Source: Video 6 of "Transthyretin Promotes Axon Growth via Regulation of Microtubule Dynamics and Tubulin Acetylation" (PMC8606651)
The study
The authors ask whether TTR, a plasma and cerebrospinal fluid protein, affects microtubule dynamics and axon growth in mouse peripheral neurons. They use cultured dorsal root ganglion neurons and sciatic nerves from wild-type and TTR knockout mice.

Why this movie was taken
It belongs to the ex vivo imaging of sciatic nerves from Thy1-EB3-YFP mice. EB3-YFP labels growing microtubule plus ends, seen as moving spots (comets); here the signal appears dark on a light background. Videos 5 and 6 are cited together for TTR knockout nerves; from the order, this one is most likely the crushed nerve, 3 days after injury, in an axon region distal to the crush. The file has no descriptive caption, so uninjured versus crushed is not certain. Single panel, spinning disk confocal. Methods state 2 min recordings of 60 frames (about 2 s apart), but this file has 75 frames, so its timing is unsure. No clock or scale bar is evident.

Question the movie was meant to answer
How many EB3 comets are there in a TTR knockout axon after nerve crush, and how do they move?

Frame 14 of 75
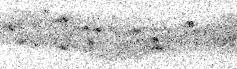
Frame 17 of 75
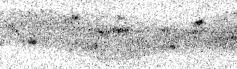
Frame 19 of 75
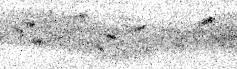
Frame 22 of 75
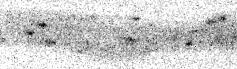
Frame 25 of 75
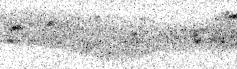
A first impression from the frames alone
Plus ends that follow the lower edge of the swelling repeatedly grow at about half to two thirds of the usual pace. Seen: two separate passes along this edge are slow. One spot is traceable at about frames 13-20, fades, and sharpens farther along at frames 26-30. Judged by eye, its average step is about half the typical step. A second end passes at about frames 48-68, mostly at about two thirds of typical pace. The first lower-margin comet also crept at frames 1-5, then took much longer steps as it left the bulge. Over similar stretches, ends through the middle of the swelling (14-22) or along the margin beyond it (59-70) keep the usual or a faster pace. Inference: the slowing may belong to the place, not to individual microtubules. A local shortage of free tubulin, a different set of tip factors, organelles packed in a varicosity, or bending of the microtubule against the membrane could cause it. The notes called single ends slow but did not link them by location. Curvature of the path and out-of-plane travel could account for part of it.

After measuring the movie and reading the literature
Two slow microtubule tips in one axon bulge
Two of the three growing microtubule tips tracked along one path at the lower edge of an axon bulge were slow throughout, but the third sped up to full pace inside the bulge and slow stretches occur elsewhere, so the place is not shown to be the cause.

The reader's two slow passages are real, but a slow place is not established. Of three tips tracked on this lane, two are slow throughout: 1.97 and 2.47 px/frame, against an axon median of 3.4. The first runs from frame 13 to 36 as one straight track, through the stretch where the reader lost it. The second arrives at about 5 px/frame, slows abruptly near x=90 at frames 43-45, and crosses the bulge slowly; a handoff between two tips there is not excluded. Curvature is already counted. Tilt alone would need about 5 µm of depth in an axon about 3.5 µm across. Drift and repeated frames are too small or absent.

The third tip speaks against the claim. It creeps at frames 1-5, then reaches 4.3-4.8 px/frame while still inside the bulge and 5-8 px from its edge. The reader placed this change at the exit from the bulge, which is wrong.

Four tests of a place effect were run. A scan picks this edge as the slowest window, but shuffled tracks match it with a probability between 0.05 and 0.25. Bulging margins of this axon are not slower than other margins: 3.48 and 3.60. Tips using one lane at different times share speed only weakly, r=0.21, with a range including zero. Close neighbours are mixed, two fast and two slow, which argues against a sharp lane and leaves a looser local effect possible. In other movies, Video 5 has a marginal slowing of about 10% at bulging margins and Video 4 the same sign without significance; Video 3 could not be tested. Tracking there is poor, so this is weak support. Slow stretches also occur outside the bulge.

The cause is untested. With two tips, chance and a local obstacle cannot be separated. Chance is favoured because persistent speed differences and pauses are known for single microtubules in vitro (PMC10752587).

The paper reports growth rates from trace ends and pools lanes in its kymograph of this same axon; it does not discuss position in the bulge. Ten searches found no matching report. What remains is a two-tip coincidence in one axon. Longer movies with many tips per lane, z-stacks and an organelle label would settle it.

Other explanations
1. A fixed structure or local condition along the lower bulge lane slows ends: about 17%. For: 2 of 3 tips, onset x about 89-92. Against: n=2; track 8; scan not significant; 2 of 4 close neighbours also slow, so no sharp lane.
2. Whole-bulge shortage of tubulin or tip factors: about 5%. For: two slow neighbours. Against: mid and upper bulge means 3.3 and 3.45, track 8 fast.
3. Out-of-plane growth as the whole cause: under 5%. At median speed the missing path needs about 58-63 px of depth (5 µm), more than the widest visible axon width, 41 px (3.5 µm); assumes a roughly round axon. A partial share is possible: track 26 is dimmer after slowing (SNR 6.5 against 11.9).
4. Track-joining error: about 5%; it would remove the abrupt drop in pass 2 (two tips) but not the slow leg. It hardly affects pass 1.
5. Drift or repeated frames: excluded in size by; other tips move fast in the same frames.

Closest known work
Nearest: PMC10752587 (opened at passages): single microtubules in vitro show persistent differences in growth speed and stochastic pauses. Same kind of behaviour; differs in being purified tubulin under load. What is left as new is only the coincidence of two slow tips on one lane in an axon bulge, n=2. It cites Geisterfer 2020 on local plus-end density (title seen only). PMC8606533 (opened at passages): EB3 velocities in cultured cells, near-Gaussian, successive intervals uncorrelated; the sustained slow legs here look more persistent. PMC5397401 (opened at passages): EB3 speed differs between axon types and proximal/distal regions in zebrafish; not within a few µm, no bulges. PMC12876149 (opened at passages): EB3 comets of adult DRG and RGC neurons, slower in the RGC soma; passages returned do not describe swellings. All ten searches gave no title or opening reporting EB3 slowing along an axonal swelling.

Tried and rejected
A sharp lane with full-speed neighbours: rejected, 2 of 4 neighbours are slow. Region space-time autocorrelation: lag peaks unstable (3.3 and 4.25 px/frame at two lags in the lower bulge); it gives no support for slowing. Same-lane correlation without a time gap gave p=0.04 here and p=0.001 in Video 5, but could pair fragments of one comet; with a gap of at least 10 frames the ranges include zero. Inverted-contrast control: 18 against 65 tracks here, 57 against 109 in Video 5, 61 against 111 in Video 4, so those tracks are weak evidence. Two-piece breaks in tracks 8, 20, 40 may be track merges and were not relied on. Comet length barely changed on slowing (10.9 to 10.1 px), so it does not independently confirm slower growth.

